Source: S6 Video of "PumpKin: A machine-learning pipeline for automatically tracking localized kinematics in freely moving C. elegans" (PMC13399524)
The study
The authors build a label-free method to measure pharyngeal pumping (feeding) in freely moving adult C. elegans. One Faster R-CNN model finds the pharyngeal bulb and crops a window around it; a second finds the grinder, the pharyngeal structure that processes food, inside that window. Later steps separate grinder motion from body and plate motion.

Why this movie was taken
It is an example of the second model's output for a single moving worm on agar. Brightfield, no fluorescent marker. The view is the 250 x 250 pixel window cropped from a 3840 x 2160 stereomicroscope video (6.3x), re-centred as the worm moves; the plate could also be moved by hand. The orange box appears to be the model's grinder detection. Strain (N2 or eat-2) and prior feeding are not stated. Recordings were about 30 s at 22 frames per second; many frames here seem duplicated. No clock or scale bar; the grinder is under 30 µm wide.

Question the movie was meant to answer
Where does the detector place the grinder in each frame as the worm moves, and how does the box behave relative to the body?

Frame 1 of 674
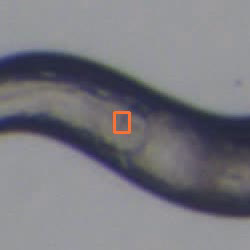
The pharynx of this adult worm is a neuromuscular feeding tube made of corpus, narrow isthmus and terminal bulb, joined to the intestine by a valve. In each pump, known from other work (PMC4791602), the corpus and terminal bulb contract almost together, then the anterior isthmus, and after about 0.2 s they relax. The corpus lumen opens and draws in bacteria, while the bulb muscles move the grinder's cuticular plates to crush food already there. MC motor neurons set the fast rhythm, and M3 neurons help end each contraction. Worms on food pump about four times a second, so a stroke lasts only a few frames at 22 frames per second. Pumping falls sharply after removal from food (PMC4875951), so this worm on agar may be pumping much less. The test here is whether the detector can stay on the grinder while locomotion bends and carries the whole head.

At this moment the anterior body is held in a shallow S-bend, as expected from alternating dorsal and ventral body-wall muscle contraction during crawling. The narrower pharyngeal end leads toward the head, and a rounded border marks the back of the terminal bulb. The pale region behind it is probably the anterior intestine. The detector places the grinder inside the bulb, on a faint darker patch consistent with its plates. One frame cannot show whether the worm is pumping.

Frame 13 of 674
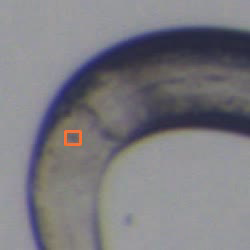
The worm is bending its anterior body deeply, from the shallow S into a hook, while the point of sharpest bending moves from ahead of the terminal bulb, near the head, back to the bulb itself. A bend passing tailward along the body is what forward crawling produces. Body-wall muscles on the inner side are probably shortening while those opposite relax; moving the plate could shift the worm but not reshape it.

The pharynx is swung with the head, turning the bulb's axis steeply. The detector mostly stays on a dark patch just ahead of the bulb's rear border, now a distinct dark line, and its box goes from tall to slightly wide, as expected if it follows a grinder lying across the turning pharynx. Midway, at frame 7, the box briefly sits against the rear border, more likely a localization slip than a grinder stroke. Pumping cannot be separated from this much larger head movement, which is why body motion must be removed first.

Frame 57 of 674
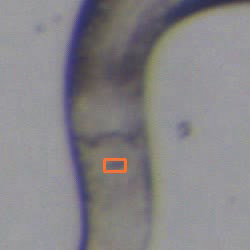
The worm completes about one crawling cycle, carrying its pharynx through the opposite bend and back. After the hook, the region around the terminal bulb nearly straightens, curves the other way at frame 28, then forms a similar hook at frame 50. Motor neurons are probably driving dorsal and ventral body-wall muscles in alternation, with stretch feedback helping each bend pass tailward. The bulb advances headfirst past specks on the agar, so this is forward crawling rather than plate motion. The repeat takes about 37 frames, roughly 1.7 s at the stated frame rate.

The detector stays on the grinder's dark patch just ahead of the bulb's rear border in these samples. Its upright box becomes wide, nearly square, tall, then wide again as the pharynx rotates, supporting a grinder elongated across the pharyngeal axis. These shape changes therefore need not mean pumping; at these intervals, whole strokes could be missed.

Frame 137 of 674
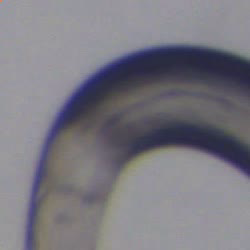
The worm keeps crawling, its body-wall muscles throwing the pharynx through about two more dorsal-ventral cycles. The bulb region curves one way at frame 70, the opposite way at frame 84, then repeats this at frames 110 and 124. The cycles last about 35 to 41 frames, nominally 1.6 to 1.9 s and close to the earlier one, so the motor rhythm is steady. The tapered head tip at frame 70 confirms which end leads.

The detector usually stays on the grinder but drops it three times: at 59, at 117 to 121 and at 135 to 137, leaving only a mark at the window's corner, probably an empty or default output. The bulb lies near or at the window's edge in the last two gaps, so poor centring may have contributed. At 59 it is well inside a sharp window and the grinder shows as a narrow dark bar lying across the bulb, so centring cannot explain that loss. The patch is also still visible ahead of the bulb's rear border at 137. These gaps are therefore not evidence that pumping stopped. The thin line along the bent body behind the bulb is probably the intestinal lumen.

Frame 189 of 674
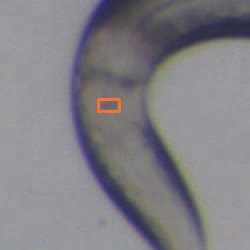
The worm interrupts its steady rhythm by backing up, then resumes crawling forward into another deep hook. Between frames 137 and 145 the bulb slides backward around the same left bend it had just entered, so that bend ends up ahead of it; the retreat is two to three body widths in about 0.4 s. A head swing alone would not carry the bulb back along the body's own track, so this is a reversal. Command interneurons such as AVA probably shifted drive from forward (B-type) to backward (A-type) motor neurons. From about 147 a fresh right bend of the head deepens and lies behind the bulb by 163, followed by the opposite bend at 172 to 189, which is forward crawling again. The two left hooks are 52 frames apart instead of the earlier 40 or so, so the reversal lengthened the cycle.

The detector regains the grinder by 139 and mostly keeps it just ahead of the bulb's rear border. It fails at 167 and 171, when the bulb lies at the window's edge, yet succeeds with the bulb at that edge at 169. It also succeeds at 189 in a hook like that at 137. Neither bending nor poor centring alone explains the losses. Pumping remains unresolved.

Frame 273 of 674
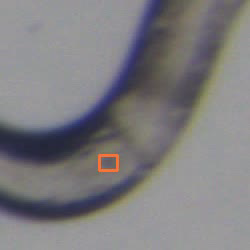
The worm crawls forward through about two more cycles, its pharynx swinging between opposite bends while the tapered head still leads. Nearly the same posture recurs at frames 203 and 273, so each cycle takes roughly 35 frames, nominally 1.6 s. The locomotor rhythm has regained, or slightly exceeded, its pace before the reversal, with body-wall muscles probably alternating as before.

The detector loses the grinder without a break from 231 to 253, about a second and the longest gap so far, and again at 265 to 267. The long gap has several causes in turn. The head drifts out of focus until about 235, making the grinder patch indistinct. It is then sharp at 237 and 239, with the patch visible but no box. The bulb runs to or past the window's edge at 243 to 249, because the window fails to follow the worm, and fast motion smears the image at 251. None of this shows that feeding stopped.

The box is slightly tall at 203 but slightly wide at 273, so body orientation alone does not set its shape; grinder movement or detector jitter could contribute. At 259 a fine line, probably the intestinal lumen, runs back from behind the bulb, supporting the pale region as anterior intestine.

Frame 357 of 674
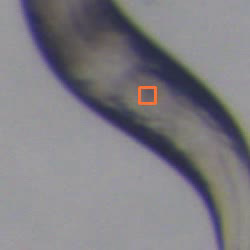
The worm keeps crawling forward, each bend passing tailward over the terminal bulb. A left bend ahead of the bulb at frame 287 forms a hook around it by 301, gives way to a right bend at 315 to 329, then repeats at 343 and lies behind the bulb by 357. The cycles take about 41 to 49 frames, nominally 1.9 to 2.2 s, so the rhythm has slowed.

The bulb's rear border runs nearly straight at 315 and 329 but looks slanted and crooked in both left hooks, lying closer to the head on the inner side of the bend. Because that returns with the posture, bending probably tilts and deforms the bulb-intestine junction; pumping need not explain it.

The detector holds the grinder throughout, including both hooks. Its box is wide with the pharynx upright, tall with it sideways at 329, and square when oblique. Orientation therefore explains most of its shape here, so the mismatch at 273 was more likely jitter or small grinder movement. Individual strokes remain unresolved.

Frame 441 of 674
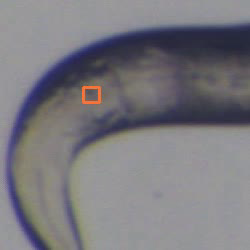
The worm backs up briefly in the middle of a right bend, then repeats that bend and resumes forward crawling. The bulb reaches the right bend by frames 365 to 369, but between 369 and 375 it slides back more than a body width, so the same bend lies ahead of it again. By 377 it is advancing once more, and a right hook closes around it at 385. Backward-driving A-type motor neurons were probably recruited for about a quarter of a second. The reversal stretches this cycle to about 60 frames, nominally 2.7 s. After it, the right hook returns at 427 and the left bend at 441, about 40 frames after their counterparts.

The bulb's rear border is flattest as a right bend arrives (365, 423), rounds once that bend lies behind it (385, 429) and slants in left hooks (409), supporting bending, rather than pumping, as the cause. The pale zone behind it ends at a darker, granular region, probably intestine rich in gut granules.

The detector loses the grinder only at 371, during the reversal. The dark patch is visible in a sharp image, and the bulb had been nearer the edge at 369 without loss, so neither blur nor centring explains it. With the bulb at similar angles, the box is tall at 399 but nearly square at 441; jitter or a grinder stroke could explain this.

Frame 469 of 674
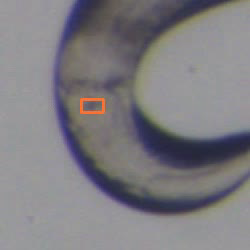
The worm breaks off forward crawling, backs up briefly, then bends its head again toward the side it had already turned. Measured against the same speck on the agar, the bulb advances until frame 457, retreats nearly two body widths by 463, and moves forward again by 465. Plate motion would carry worm and speck together, so this is a true reversal, the third so far. Command interneurons such as AVA probably shifted drive from B-type to A-type motor neurons. The reversal begins just as the bulb has straightened and a right bend was due; instead the worm makes a deep left hook by 469, which may redirect its path.

The detector holds the grinder in every frame checked, including through the reversal. Its box is nearly square at 461 but wide at 469 with the bulb similarly oriented, so jitter or grinder movement remains possible.

The bulb's rear border slants across the bulb at 461 and 463 as the bulb slides back through the left bend, as in earlier left hooks, and flattens somewhat by 469.

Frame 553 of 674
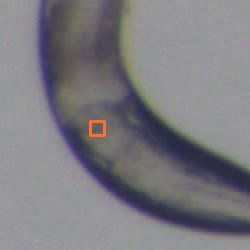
The worm returns to forward crawling after the reversal, and its rhythm keeps the old pace on a new timing. Right bends ahead of the bulb at frame 483 and left bends behind it at 525 show that each bend passes tailward. Cycles at the bulb last about 35 to 46 frames and average about 40 (nominally 1.8 s), as in earlier forward crawling, yet the old timing would have put a left bend near 483, where a right bend stands instead. The reversal probably reset the phase of the motor circuit without lastingly changing its speed. The left hook at 469 to 473 turns the body around the bulb by about 65 degrees, more than the left bends that follow, at roughly 45 to 50. The extra depth therefore belonged to the turn after the reversal rather than to ordinary crawling.

The bulb's rear border slants in the left bend at 511, is flat in the right bend near 495 and rounds between them, so its shape still follows the bend.

The detector holds the grinder throughout, with the box tall, wide or square as the pharynx turns. Pumping remains unresolved.

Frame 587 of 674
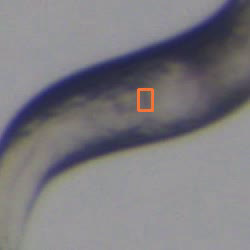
The worm crawls forward through most of another cycle. The left bend at the bulb persists at frame 559, then the head turns right by 564 as the bulb advances about a body width past a speck on the agar. This right bend tightens into a deep hook around the bulb by 576, with the tapered tip folded back, and lies behind it by 587 as a left bend forms ahead. The right bend at 564 follows the matching one at 483 by about two cycles of 40 or so frames, so the reset rhythm is holding. Turning around the bulb reaches about 60 degrees here, showing that body-wall muscles still shorten strongly.

The bulb's rear border is straight at 576, with the right bend at its deepest around the bulb, and arched by 581 as that bend moves behind it, the same order as in earlier right bends. Where the bend lies, rather than a pump, probably sets its shape.

The detector keeps a box in every frame checked, wide at 576 and square when oblique. At 587 it probably slips onto the bulb's rear border, which is indistinct there: the dark patch lies farther toward the head, where the box had been at 585. Pumping remains unresolved.

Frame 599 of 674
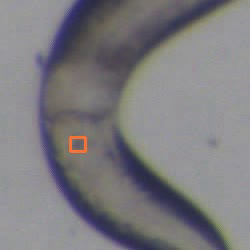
The worm crawls forward into another left bend, and the bend passes from ahead of the pharynx at frame 587 to the terminal bulb and just behind it by 599. The bulb advances steadily past two specks whose spacing stays fixed, so the body is travelling over the agar along a curved track. The bulb enters this left bend about 47 frames, nominally 2.1 s, after it entered the previous one, and leaves it about 40 frames after. The timing set after the reversal is therefore roughly holding, probably with left body-wall muscles shortening as the right ones relax.

The box returns to the grinder at 589, farther toward the head than the rear border it sat on at 587. The detector drops the grinder at 595 although its small dark patch is sharp and well inside the window, so neither blur nor bad centring explains that loss. A momentary change in grinder appearance, possibly from a stroke, or borderline detector confidence could. The box is also wide at 589, when a grinder lying across the pharynx should make it tall.

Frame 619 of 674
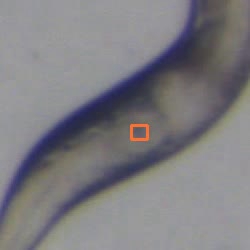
The worm crawls forward through half a cycle, its left bend passing behind the terminal bulb by frame 602 while a right bend forms ahead, tightens around the bulb at 612 and lies behind it by 616 to 619 as the head turns left. These right-bend postures come about 32 to 36 frames after their counterparts at 576 and 587, shorter than the 38 to 48 frames since the reversal. This cycle was therefore faster (nominally 1.5 to 1.6 s), probably because the motor circuit alternated its drive to the two sides sooner.

The bulb's rear border is nearly straight at 612 but rounded at 616, repeating the change from 576 to 581. Where the bend lies relative to the bulb therefore probably matters more than a pump, although a focus shift could contribute.

The detector holds the grinder in all frames checked. Its box is wide at 612, as expected across an upright pharynx, but still wide at 616 with the pharynx nearly sideways, so orientation again fails to explain its shape. Pumping remains unresolved.

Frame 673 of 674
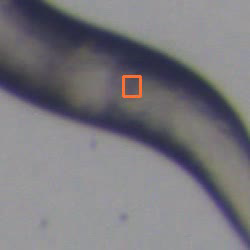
The worm keeps crawling forward through about one and a half more cycles, at the faster rhythm it adopted in the last interval. The left hook ahead of the bulb at frame 628, with the tapered tip folded round, gives way to a right hook around the bulb at 646 and another left hook by 664. Cycles take about 31 to 36 frames, nominally 1.4 to 1.6 s, so the shorter cycle was more than a one-off. The motor circuit is probably still alternating its drive to the body-wall muscles sooner.

The bulb's rear border is arched at 645 as the right bend arrives and straight at 647, repeating the sequence of the previous right hook and supporting bend position as the cause of its shape.

The detector usually keeps the grinder ahead of that border but loses it at 647, at 657 and from 667 to 671. The first two losses come in sharp, well-centred images with a faint dark patch visible; in the last the patch is indistinct in a soft image. The box is mostly wide with the pharynx upright, square when oblique and tall when nearly sideways, so body rotation explains most of its behaviour. The movie shows the grinder followed through crawling with occasional losses, but cannot resolve feeding strokes.

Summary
Two muscle systems share this worm's head. Body-wall muscles, contracting alternately on opposite sides, bend the body. Pharyngeal muscles, known from other work to pump several times a second on food and much less off it (PMC4875951), move the grinder's plates in the terminal bulb. Only the first is clearly seen at work here.

The worm mostly crawls forward, with bends forming ahead of the bulb and passing tailward, and backs up briefly three times. Times assume 22 frames per second; each picture is shown about twice, so true sampling is nearer 11 per second.
- 0–6 s: cycles last about 1.6–1.9 s.
- 6.2–6.6 s (frames 137–145): first reversal, two to three body widths.
- 7–16 s: cycles of about 1.6–1.9 s slow to about 2.2 s.
- 16.8–17.0 s (369–375): second reversal, in the middle of a right bend.
- 20.8–21.0 s (457–463): third reversal, nearly two body widths past an agar speck, then a deep left hook.
- 22–27 s: cycles of about 1.6–2.2 s with shifted timing.
- 27–30.6 s: cycles shorten to about 1.4–1.6 s.

Throughout, bending swings the pharynx far more than a stroke could move the grinder.

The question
The movie answers this partly. Of the 337 pictures checked (every other frame), 308 carry a box, nearly always on the dark patch just ahead of the bulb's rear border, in shallow bends and deep ones. The upright box travels with the pharynx and does not rotate, but its shape follows pharynx orientation: width over height rises from about 0.9 with the pharynx sideways to 1.5 with it upright, as expected for a grinder elongated across it. The match is loose, since about a quarter of sideways boxes are still wide.

The 29 missed pictures are 59, 117–121, 135–137, 167, 171, 231–253, 265–267, 371, 595, 647, 657 and 667–671. The longest lasts about a second, with defocus, the bulb leaving the window and motion smear in turn. Others sit at the window's edge, but 59, 237–239, 371, 595 and 647 are sharp, with the patch visible, and unexplained. At 7 and 587 the box probably sits on the rear border. Without hand-marked positions, accuracy is unmeasured, and sampling hides strokes.

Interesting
1. Each reversal delayed the crawling rhythm. The cycles containing the three reversals took about 56, 60 and 63–70 frames, against 31–49 otherwise, and forward cycles near 40 frames returned afterward. Forward and backward movement use different oscillators (PMC5780044), and briefly inhibiting head muscle shifts the forward rhythm's phase (PMC8560089), so switching circuits may hold or reset the forward one. Confidence is good for the delay, low for the mechanism. Optogenetically trigger AVA at different phases and measure the following bends.

2. The bulb's rear border changes shape with each bend. It slants toward the head on the inner side of a bend, is straight as a right bend reaches the bulb (311, 423, 577, 613, 647), and rounds as that bend passes behind. Repetition with posture favours passive bending over pumping, though lighting and focus also change with orientation. Confidence is moderate. Film at high magnification and speed, comparing pumping and silenced pharynges.

3. The worm turned left by about a right angle. Its heading, averaged over each cycle, is steady until about frame 340, then swings roughly 50 degrees around the left hook at 343–353 and the second reversal, and about 40 more after the third. Deep hooks around reversals may have steered it. Confidence is moderate, because the plate could have been rotated. Track the full body against fixed plate marks and compare dorsal with ventral curvature.

